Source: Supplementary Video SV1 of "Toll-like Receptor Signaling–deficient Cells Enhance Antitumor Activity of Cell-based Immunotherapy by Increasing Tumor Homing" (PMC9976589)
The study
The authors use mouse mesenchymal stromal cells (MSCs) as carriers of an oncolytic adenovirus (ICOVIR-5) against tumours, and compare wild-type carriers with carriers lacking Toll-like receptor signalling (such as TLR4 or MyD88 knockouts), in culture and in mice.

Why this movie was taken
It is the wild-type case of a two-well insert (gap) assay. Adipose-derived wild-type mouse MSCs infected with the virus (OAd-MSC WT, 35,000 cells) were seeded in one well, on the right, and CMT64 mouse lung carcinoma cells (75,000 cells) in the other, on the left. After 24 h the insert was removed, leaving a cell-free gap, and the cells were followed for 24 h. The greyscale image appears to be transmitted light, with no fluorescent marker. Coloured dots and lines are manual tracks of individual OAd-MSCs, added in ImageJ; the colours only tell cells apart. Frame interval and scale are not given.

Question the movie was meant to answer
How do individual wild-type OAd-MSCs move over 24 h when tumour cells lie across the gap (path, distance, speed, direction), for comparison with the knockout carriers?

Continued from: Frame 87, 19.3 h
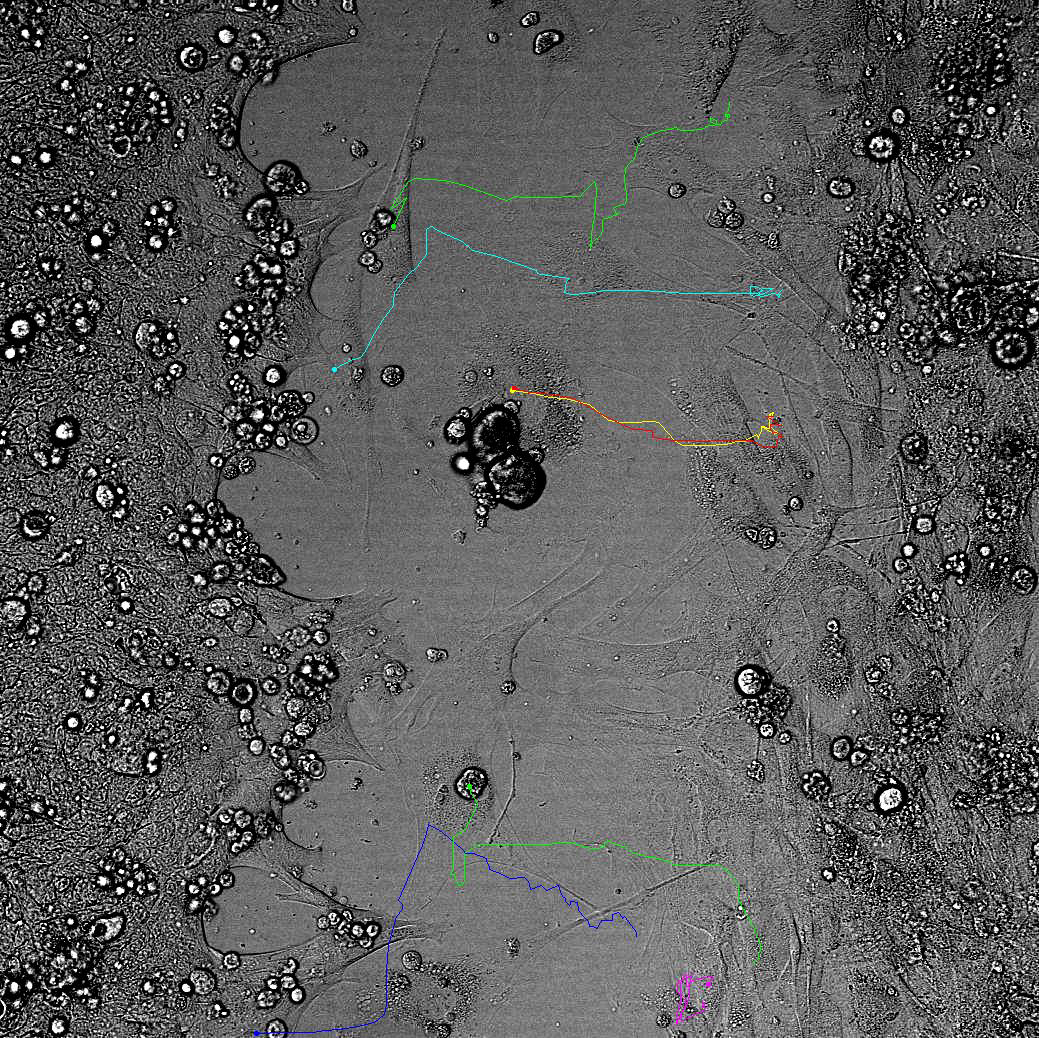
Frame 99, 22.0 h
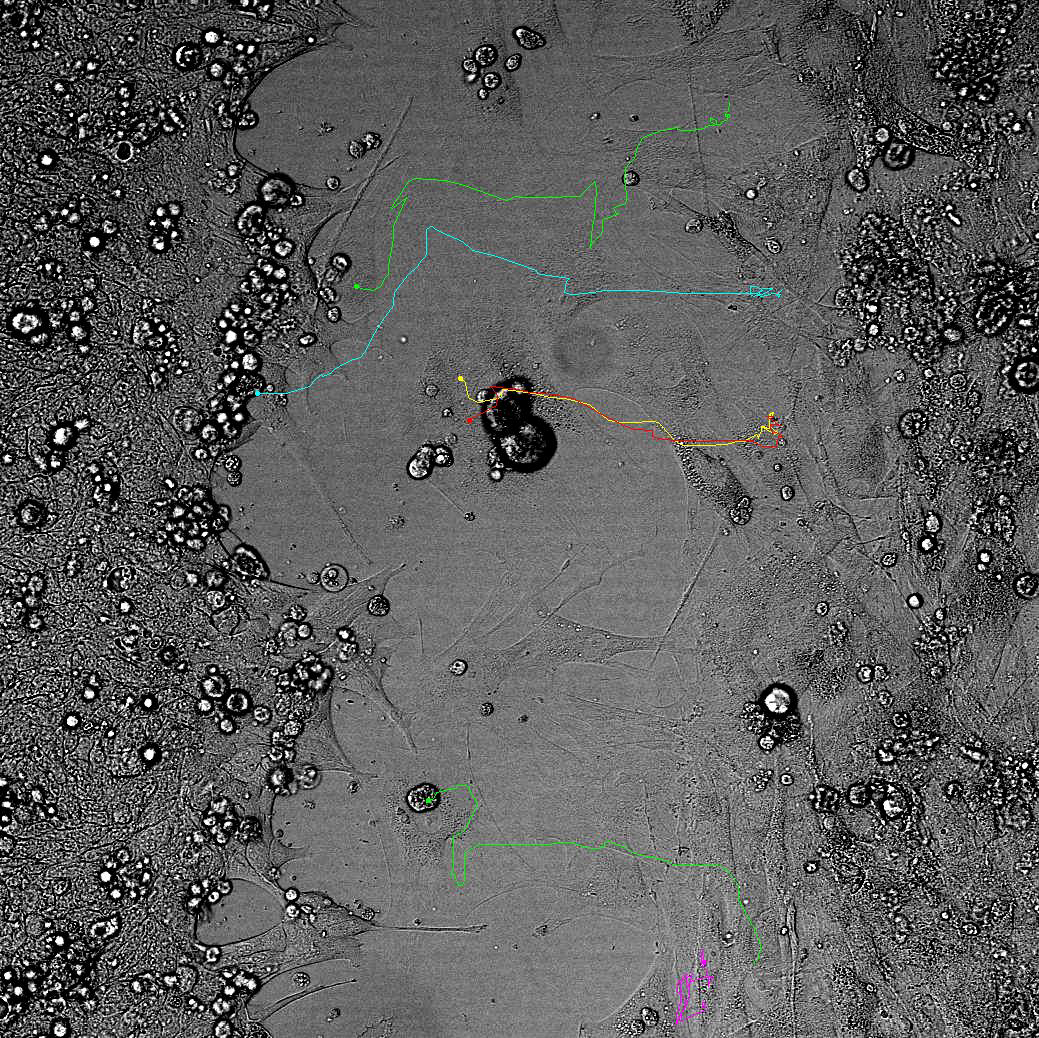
Several carriers now complete the crossing, and each pulls against tension stored in its rear. The upper straight-runner keeps bending out of its run along the front and reaches the rounded CMT64 cells at the margin by about 20.6 h, then slows. The long process that had stretched ahead of it along the front becomes its trailing strand: the near end swings tumourward with the body, while the far tip stays fixed in the gap beside a pointed CMT64 process. An adhesion built during the earlier run therefore probably still holds.

The former border-drifter slides along the front until about 20.6 h, then bends tumourward. Its spindle-shaped process tilts and draws in at its far end, as expected if the rear is released gradually.

The broad granular MSC spreads beneath and around the collapsed cell's dark bodies, which shift along the front, probably carried on it. Its two tracks separate after 20.6 h, yet granular cytoplasm lies on both sides of the bodies, so two marks on one spread cell and two overlapping cells are both possible.

The lower curving cell turns tumourward, carrying its sphere. CMT64 processes lengthen too. The low leader's track ends after 19.3 h, leaving its fate unknown.

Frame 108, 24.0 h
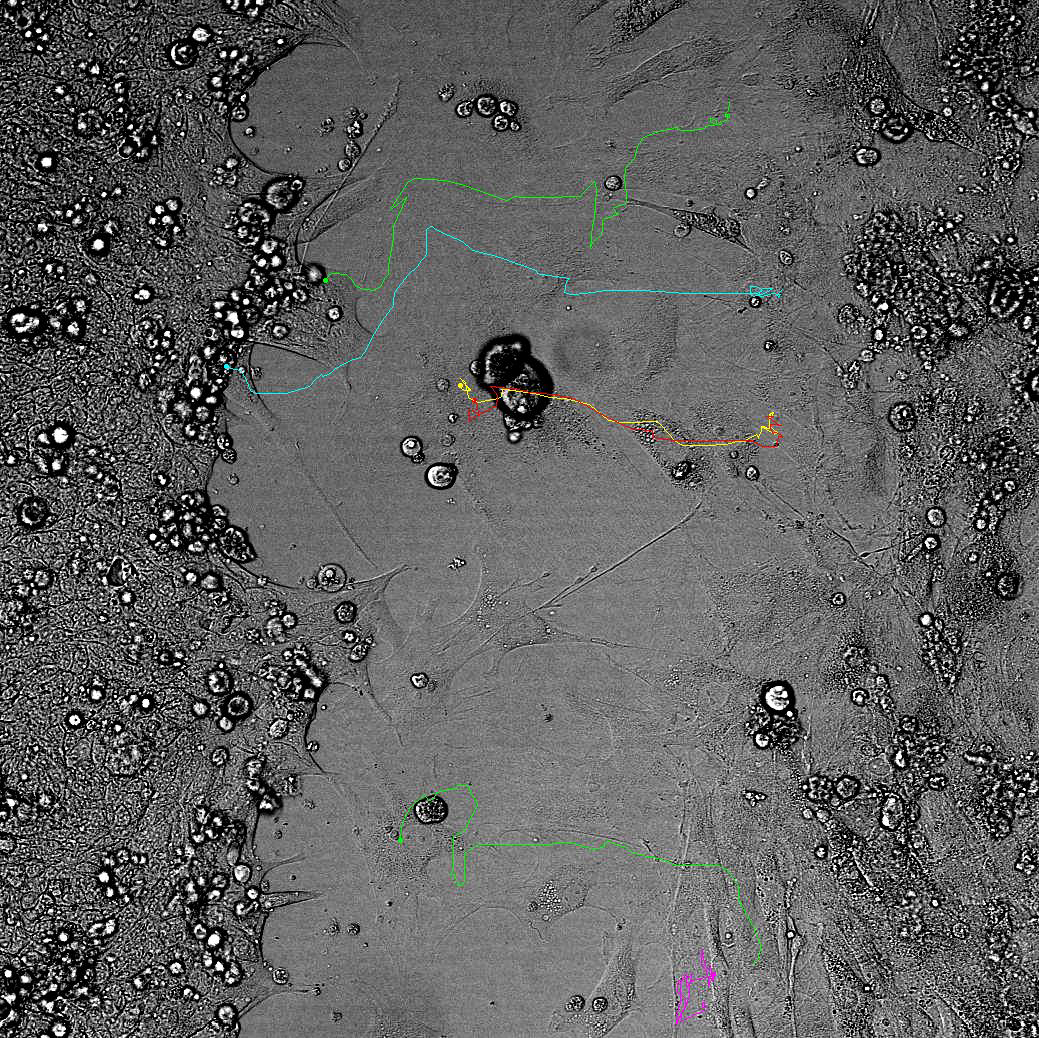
By the end of the movie the carriers split between arrival, stalling and staying at home. The marked MSC already at the CMT64 border creeps on among the rounded tumour cells, while its long strand's far tip stays fixed in the gap, so the rear is probably still anchored. The uppermost marked MSC also edges tumourward to the margin. The two marks beside the collapsed cell only jitter, probably because this spread MSC, or pair, has lost a dominant front.

The lower curving cell nearly stalls: its mark moves off the sphere and onto the flat granular body, mostly along the front, so this step may partly be repositioning. Below, a broad, pointed CMT64 projection collapses back between about 22.4 and 22.9 h, leaving a thin, straight strand that is itself gone by 24.0 h. Such abrupt recoil suggests the projection was under tension until its adhesions gave way. Behind the travellers, unmarked MSCs elongate and spread into free space, yet the lowest marked cell still wanders near home.

Most long tracks thus end tumourward, but by uneven, interrupted crawling. Without a tumour-free gap, chemotaxis cannot be separated from the pull of open space.

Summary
Wild-type carrier MSCs cross by protruding, gripping the substrate and contracting, and how well each cell coordinates these steps seems to set its path. Until about 1 h, MSCs mainly probe with processes while most bodies stay put. From 1.3 to 5.6 h, a few polarise and crawl into the gap; one pulls its body forward behind a firm front, leaving a long tail. By 10.8 h, more cells advance separately, while the spindle-shaped MSC has slipped back along its own path. CMT64 cells extend pointed lamellae. The leading traveller makes the first apparent contact at about 12.8 h, recoils at 13.7 h, respreads and, though no longer tracked, snaps onto the tumour margin by 17.7 h. The MSC beneath the dark sphere collapses around 14 h and never respreads. From 16.4 to 22 h, carriers cross, follow neighbours and turn, with tails releasing or stretching. By 24 h, two upper tracks end at the tumour margin, others stop in the gap, and one low cell remains near home. The CMT64 sheet advances little, so the MSCs do most of the crossing.

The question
Partly answered. Most tracked MSCs move toward the tumour side, but by bent, stop-and-go paths (compare 2.0, 10.8 and 24.0 h). The upper straight-runner travels roughly one initial gap width net; the border-drifter goes somewhat less, by a path of similar length but more bends (net displacement about two thirds of path, against four fifths). The lower curving cell and the pair beside the collapsed cell cover over half a gap width, and the lowest cell wanders with little net movement. The best sustained runs cover about a sixth of the gap per hour; absolute speed needs the missing scale and frame interval. Tracks that end early, marks on bare substrate and cells carrying two near-identical tracks limit precision: the leading traveller's track stops well before the cell arrives. Direction alone cannot show chemotaxis. In earlier transwell work, infected mouse MSCs migrated toward CMT64 cells as well as uninfected ones did, but also toward normal fibroblasts (PMC5542197). Carriers also cross in both knockout movies, so crossing itself is not special to wild type.

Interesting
The spindle-shaped MSC's body recoils along its own path between about 10.1 and 10.3 h while its leading process still holds; the process withdraws only near 11.9 h. Grip under the body, rather than direction sensing, may limit its travel. I am confident of the retreat, moderately of the cause. Labelled paxillin, traction microscopy and low-dose blebbistatin would test it.

The MSC beneath the sphere rounds up between 13.5 and 14.1 h, then becomes smooth and dark. Carrier death is likely, but viral lysis is doubtful: mouse adipose MSCs did not amplify this virus or show cytopathic damage, whereas CMT64 cells are semi-permissive (PMC5542197). A viral reporter, a death dye and uninfected MSCs would separate the causes.

The CMT64 margin changes from nearly straight at 0.0 h to deep concave arcs between pointed, anchored-looking tips at 16.4 and 24.0 h, and one projection recoils abruptly near 22.7 h. In other epithelia, concave edges move in a purse-string-like way while convex ones crawl (PMC12527913), so tension may shape this edge. Similar arcs form opposite both knockout carriers, so they do not need carrier TLR4 or MyD88. The shape is clear; the mechanism is a guess. Actin and myosin imaging, laser cutting and CMT64 cells without MSCs would test it.

